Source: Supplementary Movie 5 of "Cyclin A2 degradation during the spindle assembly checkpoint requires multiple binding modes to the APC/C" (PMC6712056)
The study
The authors ask which short sequences (candidate degrons) in cyclin A2 matter for its ubiquitination by the APC/C and its degradation in mitosis. They use biochemistry, cryo-EM and live imaging of human HEK293 FlpIn-TRex cells expressing eGFP-tagged cyclin A2 variants from a doxycycline-inducible promoter, at about the endogenous level.

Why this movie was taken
It shows the Δall mutant, in which four candidate sequences (KEN box, D1 box, D2 box, ABBA motif) are all mutated, for comparison with wild type (Movie 3) and ΔKD1A (Movie 4). Cells were released from a thymidine block and imaged without a spindle poison ("unperturbed mitosis"). Green: eGFP-cyclin A2 Δall. Magenta: DNA (SiR-DNA). Grey: bright field. Single merged panel, confocal, 40x water lens. Printed clock is hh:mm, from -00:15 to 01:24, about 3 min per frame; time zero is probably nuclear envelope breakdown, as in the paper's plots, but this is not stated for the movie. No scale bar.

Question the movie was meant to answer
How do the eGFP signal and the chromosomes behave over time in a cell expressing this mutant?

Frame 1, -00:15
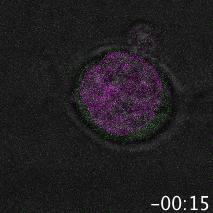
This human HEK293 cell is about to enter mitosis, its nucleus still intact and cyclin A2 already present. From other work, cyclin A2 activates CDK2 and CDK1 to drive S phase, G2 and mitotic entry. The APC/C with Cdc20 then ubiquitinates it for the proteasome, starting soon after nuclear envelope breakdown. That is early: the spindle checkpoint still protects cyclin B1 and securin, whose destruction later permits anaphase. Here the eGFP-tagged cyclin lacks four candidate APC/C recognition sequences, so the eGFP level tests whether it can still be destroyed on time, and the DNA shows whether chromosomes can align and separate if it is not.

At -00:15 the DNA fills one large, rounded nucleus occupying most of the cell. Its texture is patchy but shows no separate chromosomes, fitting late G2 or early prophase; the DNA-poor areas are probably nucleoli that have not yet dispersed. eGFP-cyclin A2 is faint, clearest in the thin cytoplasmic rim, with speckle within the nucleus that the DNA signal makes hard to judge. Some cyclin A2 is known to move into the cytoplasm before mitosis, so this cytoplasmic pool is expected. The cell is already round, but HEK293 cells attach weakly, so rounding alone does not prove mitotic entry.

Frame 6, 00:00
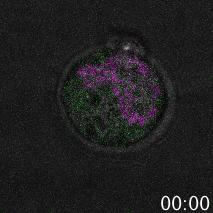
The cell passes from prophase into prometaphase, and its nuclear envelope probably breaks down between -00:03 and 00:00, which supports reading time zero as envelope breakdown. The preparation is gradual: chromatin becomes coarser and cytoplasmic eGFP-cyclin A2 clearer, while the nucleus keeps a smooth outline until about -00:06. By -00:03 the nucleus is angular and notched. In other cells, dynein pulling on centrosomal microtubules dents and helps tear the envelope, so that may be happening here.

Within the next three minutes the DNA loses its rounded boundary and becomes a bent, clumpy mass on one side of the cell. Condensed chromosomes are probably being captured by spindle microtubules, and a forming pole may lie in the hollow of the bend, though no spindle is labelled. eGFP-cyclin A2 now occupies the freed space and gaps between chromosomes, as expected once nucleus and cytoplasm mix. It shows no clear loss, but wild-type destruction would only be starting now, so stability is still untested.

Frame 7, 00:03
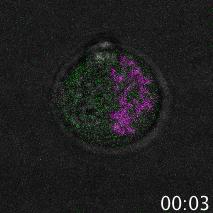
The cell moves further into prometaphase, drawing scattered chromosomes into a more compact, elongated group. The arm of DNA that reached across the cell at 00:00 is gone, and the chromosomes now form an irregular, open band along one side, with clumps projecting from its edges and a chromosome-poor gap inside. Spindle microtubules and motors are probably gathering them. In other human cells, early prometaphase chromosomes often form a ring around the nascent spindle, and the gap could be part of one. The cell may also have turned or shifted in focus, so some of the apparent movement could come from a different optical section. This is not yet a metaphase plate.

eGFP-cyclin A2 Δall remains throughout the cytoplasm and in gaps between chromosomes, with no clear fall. Since wild-type destruction takes many minutes, three minutes of persistence cannot yet distinguish a stable mutant from one just starting to be degraded.

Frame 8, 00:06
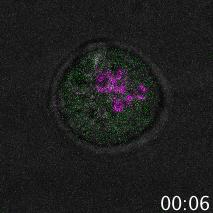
The cell is still in prometaphase, and its chromosomes now lie nearer the cell centre, which fits a spindle that is centring itself while it gathers them. The long band along one side has gone. In its place is a smaller, open cluster, with several clumps set apart toward the cortex and no single line of alignment. Kinetochores are probably still exchanging side-on microtubule contacts for end-on ones, so the outlying clumps may be chromosomes not yet brought in. Less DNA is visible than at 00:03. Since DNA cannot vanish in three minutes, part of the set must lie outside this optical section, and the cell or spindle may have rotated, so not all of the change need be chromosome transport.

eGFP-cyclin A2 Δall still fills the cytoplasm, now on all sides of the chromosomes, at about its level of 00:03. This does not yet mark the mutant as stable, because in the companion wild-type cell (Movie 3) the signal is also still at its peak at 00:06.

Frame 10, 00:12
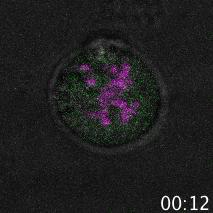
The cell is still in prometaphase and has begun to organise its chromosomes along an axis, but alignment is far from complete. At 00:09 the chromosomes are scattered clumps; by 00:12 many form a ragged, branching band through the cell centre, perhaps an early plate, with two clumps well off to one side. Those two may be chromosomes near a spindle pole, not yet bi-oriented, whose unattached kinetochores would keep the checkpoint on. More DNA is now visible than at 00:06, supporting the idea that part of the set was then out of the optical section, so some of this spreading may be rotation or focus.

The bulge at one edge at 00:09, less prominent by 00:12, is probably not a bleb of this cell. It lies where a small granular body has touched the cell since before mitosis. That body carried a faint DNA stain but no eGFP while it stood clear of the cell, so it is probably a dead-cell fragment lying against the surface.

eGFP-cyclin A2 Δall stays level from 00:03 to 00:12, while the wild-type cell of Movie 3 loses nearly half of its 00:06 peak by 00:12. Destruction of the mutant is therefore delayed or absent.

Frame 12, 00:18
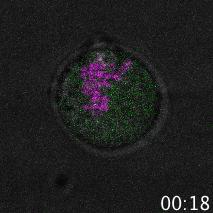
The cell gathers its chromosomes into a rough plate, but that plate is neither complete nor settled. By 00:15 the two clumps that lay to one side are gone and most chromosomes form one ragged band, so those two have probably congressed, although they could have left the optical section. By 00:18 the band has crossed to the other half of the cell, a shift of roughly a quarter of the cell's width in three minutes, while the cell outline barely moves. The whole spindle has therefore probably rocked or turned, as happens in other cells when cortical dynein pulls unevenly on astral microtubules. A rod of DNA now slants from one end of the band toward the cortex, perhaps a chromosome not yet aligned, so this is still late prometaphase.

eGFP-cyclin A2 Δall still fills the cytoplasm at no less than its level of 00:12. The companion wild-type cell (Movie 3) has only about 30% of its peak left at 00:18, so destruction of the mutant is clearly delayed or blocked here.

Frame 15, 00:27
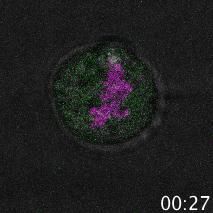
The cell brings its chromosomes back toward its centre and packs them more tightly, but not in one smooth step. At 00:21 the slanting rod lies closer to the main group. At 00:24 the chromosomes look looser again, with clumps on both sides. By 00:27 most form one thick band across the middle, with a forked end, so this is an uneven plate at best. The gradual return to the centre supports a mobile spindle, although rotation or focus may explain some of the loosening.

eGFP-cyclin A2 Δall still fills the cytoplasm on both sides of the band, with no clear fall. Wild-type protein should be largely gone by now, so the case for stabilisation strengthens. In other human cells, cyclin A keeps kinetochore–microtubule attachments short-lived, and persistent cyclin A delays alignment and anaphase. The same effect may be keeping this plate ragged, but one cell cannot show that.

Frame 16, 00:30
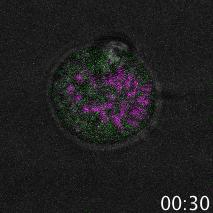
The spindle has probably swung so that this optical section now cuts across its chromosome plate instead of along its edge, although real scattering of the chromosomes is also possible. The thick band of 00:27 has given way to many separate clumps and short rods, spread over most of the cell's width in an open array with chromosome-poor gaps. A plate seen face-on looks like such a rosette, and this spindle has already appeared mobile. However, the array is uneven and somewhat wider than the band was long, and three clumps lie apart near the cortex. Rotation may therefore not be the whole story: some chromosomes are probably unaligned, or have slipped from the plate. If the band returns quickly, rotation would be favoured. The clumps do not form two opposing sets, so this is not a recognisable anaphase.

eGFP-cyclin A2 Δall still fills the cytoplasm and the gaps between chromosomes, with no clear fall at 30 minutes, further supporting stabilisation.

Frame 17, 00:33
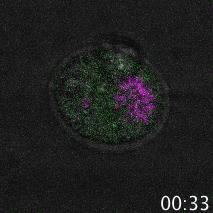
The spindle has probably swung again, so the section now catches the chromosomes gathered on one side of the cell. The spread-out array of 00:30 has become one dense group about half as wide, with a curved outer edge close to the cortex and looser clumps facing the cell centre. Such a rapid, collective change fits rotation or a focus shift better than each chromosome travelling separately, so rotation gains weight as the main cause of the earlier scattering. It is not a clean return to the band, however. The group is thick and ragged, and one clump remains alone across the cell, probably an unaligned chromosome whose kinetochores could keep the checkpoint active. No matching second set is visible, so there is no evidence of anaphase.

eGFP-cyclin A2 Δall still fills the cytoplasm, including the space the DNA vacated, with no clear fall. The cell thus retains the mutant while alignment remains incomplete, although this does not show that one causes the other.

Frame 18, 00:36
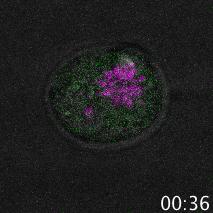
The spindle has probably turned again, bringing the main chromosome group from beside the cortex back toward the cell centre, but the cell still has no single tight plate. The group now forms two thick lobes, joined at one end and with a narrow chromosome-poor gap between them. This could be a tilted, ring-like plate cut by the section, or a ragged plate with chromosomes on either side of it. Early anaphase would also give two facing sets, but the lobes are unequal and still joined, so anaphase is only a possibility. If it has begun, the gap should widen in the next frames.

The lone clump stays apart, having shifted slightly in the same turning sense as the group. Its persistence supports a chromosome, or a few, that has truly failed to align and could sustain the checkpoint.

eGFP-cyclin A2 Δall still fills the cytoplasm with no clear fall, so the cell retains the mutant well past the expected time of wild-type destruction.

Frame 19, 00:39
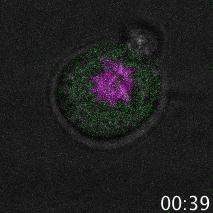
The cell shows no anaphase: the two chromosome lobes of 00:36 did not move apart, and now form one compact, star-shaped group near the cell centre. Chromosome arms point outward around its edge and a small chromosome-poor gap lies inside, as expected of a plate seen roughly face-on, with the spindle axis pointing toward the viewer. This favours the tilted-plate reading of 00:36. The lone clump is gone, so it may have congressed, but a face-on section would also miss chromosomes near the poles, and alignment cannot be called complete.

The cell outline is rounder. The granular, eGFP-poor body that has touched the cell since before mitosis now stands clear of it again, after overlapping its edge for most of the past 40 minutes. Because the body lies against the surface, its shift suggests the whole cell may have rolled, which could explain some of the apparent spindle turning.

eGFP-cyclin A2 Δall still surrounds the chromosomes without a clear fall. The companion wild-type cell (Movie 3) had already lost its signal and divided by this time.

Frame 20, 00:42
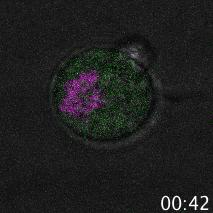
The spindle has probably moved off-centre again, carrying the chromosomes together toward one side of the cell, with anaphase still not evident. The compact star of 00:39 has shifted by roughly a quarter to a third of the cell's width in three minutes and now lies close to the cortex. The attached granular body and the cell outline move much less, so rolling of the whole cell, suggested earlier, cannot easily explain this alone. Uneven cortical pulling remains a likely cause, though a tilt or focus change could contribute.

The chromosomes now form an uneven, partly open ring, thicker on the cortical side and with a wider gap inside. This fits a tilted rosette, whose centre would hold spindle microtubules, or a plate that is still loosely packed. One anaphase set seen alone could also lie near the cortex, but no partner is visible.

eGFP-cyclin A2 Δall still fills the cytoplasm, including the space the chromosomes left, with no clear fall at 42 minutes.

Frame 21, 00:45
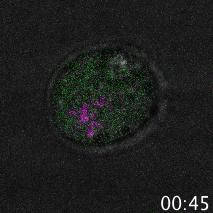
Most of the chromosomes have probably moved out of this optical section, carried by a turn of the whole cell, the spindle or both, so the section now catches only the edge of the set. The partly open ring of 00:42 is reduced to a few separate clumps near one side of the cell, with far less DNA, which cannot have been destroyed in three minutes. The granular body that protruded beside the cell now overlaps it, inside the outline. That restores weight to rolling of the whole cell, though a focus change could add to it.

Anaphase along the viewing axis could also carry both chromosome sets out of the section and leave stragglers, so it cannot be excluded. The return of one full group would argue against it.

eGFP-cyclin A2 Δall still fills the cytoplasm. Its signal is about one-seventh lower than at 00:42. Because this small dip comes just as most of the DNA leaves the section, a different level of the cell explains it better than destruction.

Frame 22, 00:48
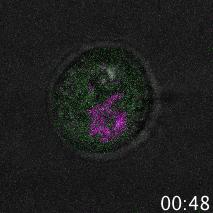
The cell still shows no sign of anaphase: a large part of its chromosomes returns to the optical section as one connected group. That argues against the anaphase along the viewing axis that I left open at 00:45, but does not exclude it, because the section holds only about 60% of the DNA signal seen in the star-shaped group at 00:39. The chromosomes again form a ragged ring around a small chromosome-poor gap, as at 00:42, so a tilted rosette remains the best reading. The granular body has moved further inside the cell outline, while the chromosomes, on the opposite side, have shifted the other way. That fits a turning cell, though a focus change probably helped bring so much DNA back into view.

Alignment still looks incomplete. A thick arm of DNA extends from the ring toward the cell centre, and a faint clump lies apart near the granular body. Either may hold unaligned chromosomes that keep the checkpoint active, but the arm could also be a tilted edge of the plate.

eGFP-cyclin A2 Δall persists around the chromosomes without a clear fall.

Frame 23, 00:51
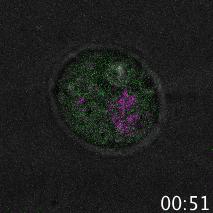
The cell is probably still before anaphase, with at least one small group of chromosomes lying apart from the rest. A distinct clump now lies across the cell from the main group and may be the faint one seen at 00:48. Chromosomes near a spindle pole, not yet aligned, would fit its small size, and their kinetochores could keep the checkpoint active. Size alone cannot settle this, however, because the section could be clipping only the edge of a larger group.

The main group has loosened into an open, C-shaped array nearer the cortex, its thick arm no longer distinct. If the clump is the same one, it and the main group turned in one sense while the granular body shifted slightly the other way. That favours the spindle turning within the cell over simple rolling of the whole cell. Less DNA is visible, so tilt or focus probably explains part of the loosening.

eGFP-cyclin A2 Δall still fills the cytoplasm, with no clear fall at 51 minutes.

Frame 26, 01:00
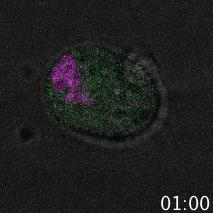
The cell is either swinging its whole chromosome set to the opposite side again or separating its chromosomes along a tilted axis, and this section cannot yet tell which. At 00:54 only sparse DNA remains, on both sides. By 00:57 a narrow band lies beside the cortex where the lone clump had been, with only a faint clump opposite, and by 01:00 that band has become a large, dense, irregular group. DNA thus fades on one side as it appears on the other, as expected if the set turns, but also if the section passes from one of two sets to the other.

The cell meanwhile stretches, its length rising from about 1.1 times its width at 00:51 to about 1.4 times at 00:57 and 1.3 times at 01:00, its most elongated shape so far. Anaphase cells lengthen like this, so anaphase gains some weight, although a turning cell can also show a longer profile. The notch beside the granular body could be early furrowing, but may only be that body protruding again. A second chromosome set opposite, or a deepening furrow, would support anaphase.

eGFP-cyclin A2 Δall still fills the cytoplasm at one hour, slightly below its 00:51 level, which the change of section could explain.

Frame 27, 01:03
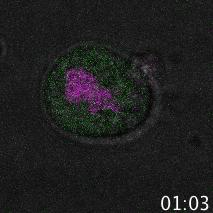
Whether the cell has divided its chromosomes stays open. The large group from beside the cortex moves back toward the cell centre, the opposite of what an anaphase set travelling to its pole would do, and no comparable second set appears, so rotation remains the simpler reading. A second set could still lie outside the section. The cell has also rounded up again, its length falling from about 1.3 to 1.1 times its width, so its stretching at 00:57 did not continue as anaphase elongation would. The notch has not deepened into a furrow and stays beside the granular body, which now protrudes at the cell edge, so that body probably made it.

The chromosomes form one dense wedge that tapers into two prongs, and the gaps seen three minutes ago have largely filled. They may be packing more closely, or the section may be cutting a tilted plate. A very faint spot across the cell may be an unaligned chromosome, though it is near the noise.

eGFP-cyclin A2 Δall still surrounds the chromosomes without a clear fall, so the mutant persists beyond an hour.

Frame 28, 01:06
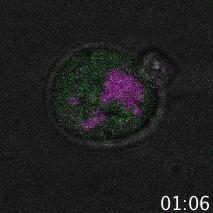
The cell's chromosomes have swung again or begun to part, and the section does not yet show which. The main group shifts toward the granular body by roughly a quarter to a third of the cell's width, while the cell outline moves much less. It now forms a broad arch around a chromosome-poor hollow, perhaps a tilted, partly open rosette with a spindle pole facing the hollow.

A short rod and a smaller clump lie apart on the side the group has left. Together they hold much less DNA than the arch, so they could be unaligned chromosomes whose kinetochores still sustain the checkpoint. They could equally be the clipped edge of a second chromosome set, since this section has often caught only part of the DNA. Their separation weakens the closer packing I suggested at 01:03.

No furrow appears; the granular body now protrudes as a distinct rounded body, which supports its having made the earlier notch. eGFP-cyclin A2 Δall persists in the cytoplasm and the hollow, without a clear fall.

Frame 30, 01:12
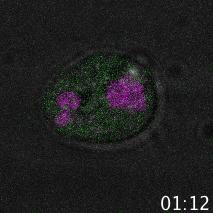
The cell now holds two separate chromosome masses and may have entered anaphase. By 01:09 a substantial second DNA mass has appeared across the cell from the main group, with a DNA-poor zone between them. By 01:12 their centres are slightly farther apart, and the cell narrows and extends at the end holding the smaller mass, its length now about 1.3 times its width, as expected of anaphase elongation.

The masses remain unequal: one is broad and compact, the other a small ring with an attached lobe. The section may cut the two sets differently, but unequal segregation, or a large unaligned group brought into view by rotation, remains possible. No convincing furrow lies between them.

eGFP-cyclin A2 Δall still fills the cytoplasm, including the zone between the masses, with no clear fall. If this is anaphase, it is visible about half an hour later than in the companion ΔKD1A cell (Movie 4), which shows two sets at 00:39 after losing most of its cyclin signal. One cell of each kind cannot show that the retained mutant caused the delay.

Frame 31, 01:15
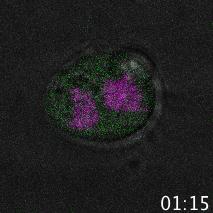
The cell now holds two chromosome masses of more comparable size, which strengthens the case that the set has divided, although their movement does not fit simple anaphase. The smaller mass of 01:12, a ring with a lobe, is now a broad crescent, so the section had probably clipped only part of it, which weakens the idea of unequal segregation. The crescent's hollow side faces away from the other mass, as when anaphase chromosomes curve around their spindle pole.

However, the masses have come closer, their centres now about a third less far apart, mostly because the crescent lies nearer the cell centre, and the DNA-poor zone has narrowed sharply. The cell itself stays as long as at 01:12, so the masses approach inside an unshortened cell and no furrow forms between them. Tilting of the spindle axis could shorten their apparent distance, but two parts of an unsegregated set brought into view by rotation remain possible.

eGFP-cyclin A2 Δall persists around and between the masses, with no clear fall.

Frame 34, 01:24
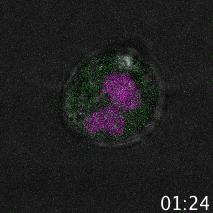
The cell still holds two chromosome masses, but it shows no sign of dividing, so whether it has completed anaphase stays unresolved. By 01:21 the masses are compact blocks with a clear DNA-poor zone between them, which fits segregated sets. By 01:24 they touch in this section, and the cell has rounded up instead of elongating. A tilting spindle could foreshorten the gap, yet the masses have now been visible for about 15 minutes without a furrow, whereas the companion ΔKD1A cell (Movie 4) pinches in within about three minutes of showing two sets. In other cells, non-degradable B-type cyclins hold cells in anaphase and block mitotic exit (PMC6706241), and cyclin B1-Cdk1 inhibits cytokinesis (PMC11445581), so the retained cyclin A2 may be acting similarly here. Alternatively, the plate has split or been scattered without true segregation.

The compact mass has smoother edges, but no decondensed nucleus forms. eGFP-cyclin A2 Δall remains throughout the cytoplasm at 84 minutes with no dimming; it is about a quarter brighter than at 00:03 to 00:12, perhaps from the change in section or continued synthesis. In this cell, the mutant is therefore strongly stabilised, alongside a prolonged, disordered mitosis.

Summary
Cyclin A2 with CDK1/CDK2 helps drive a cell into mitosis; from other work, APC/C-Cdc20 then starts destroying it soon after envelope breakdown, even while the spindle checkpoint is on. This cell carries a version without four candidate destruction signals. At -00:15 the nucleus is intact, with eGFP-cyclin A2 Δall clear in the cytoplasmic rim. The envelope probably breaks down between -00:03 and 00:00, and the protein spreads through the cell. From 00:03 to 00:27 the chromosomes gather into a ragged band. From 00:30 to about 01:06 they appear as shifting arrays, rings and clumps, never a lasting tight plate, probably because the spindle or cell turns and some chromosomes stay unaligned. The cell stretches briefly at 00:57 to 01:00, then rounds again. From 01:09 two DNA masses are visible. They may come from a late or abnormal anaphase, but they touch in the section at 01:24, and no furrow or clear daughter nuclei form. The cyclin signal does not fall over the whole movie.

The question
The movie answers this partly. The eGFP answer is clear for this cell: the cytoplasmic signal stays level from 00:03 to 00:12 and is about a quarter higher at 01:15 to 01:24. Small dips of around 15% come when most DNA leaves the section, and do not last. In the companion movies, wild type (Movie 3) falls from its 00:06 peak to about half by 00:12 and a tenth by 00:24, while ΔKD1A (Movie 4) holds until about 00:18, halves by about 00:33 and is nearly gone by 00:42. The Δall mutant is therefore the most stable of the three. The chromosome answer is less clear. They condense and gather but align poorly, and by 01:24 lie in two masses in an undivided cell. The wild-type cell has divided by 00:36 and the ΔKD1A cell furrows by 00:42. Whether sister chromatids separated in the Δall cell is unresolved, because one section cannot follow them all. One cell of each kind cannot show that stable cyclin A2 caused the delay.

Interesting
1. The chromosome set repeatedly crosses the cell within minutes (00:15–00:18, 00:39–00:42, 01:03–01:06). The ΔKD1A cell shows shifts of similar size before anaphase, so the movement need not depend on persistent cyclin A2; a longer mitosis simply gives more time for it. Confidence in the movement is moderate, in its cause low. Test: 3D imaging with labelled centrosomes and cortex, in firmly attached cells, mutant against wild type.

2. Two masses persist for about 15 minutes without a furrow, whereas the ΔKD1A cell furrows about three minutes after its two sets appear. Segregation may be uncoupled from cytokinesis by retained CDK activity, or the plate may have split without true anaphase, for instance through cohesion fatigue. The brief stretching at 00:57 also leaves open that the sets parted earlier, out of the section. Confidence is low to moderate. Test: label centromeres, securin or cyclin B1, image in 3D for longer, and add a CDK inhibitor once the masses appear.

3. From 01:18 the compact mass has a smoother, rounder outline than the spiky group at 00:39, yet its DNA signal is barely weaker. Chromosomes may be clustering without decondensing while cyclin A2 is retained, though blur or section angle could explain it. Confidence is low. Test: label Ki-67, nuclear envelope and a condensation reporter.

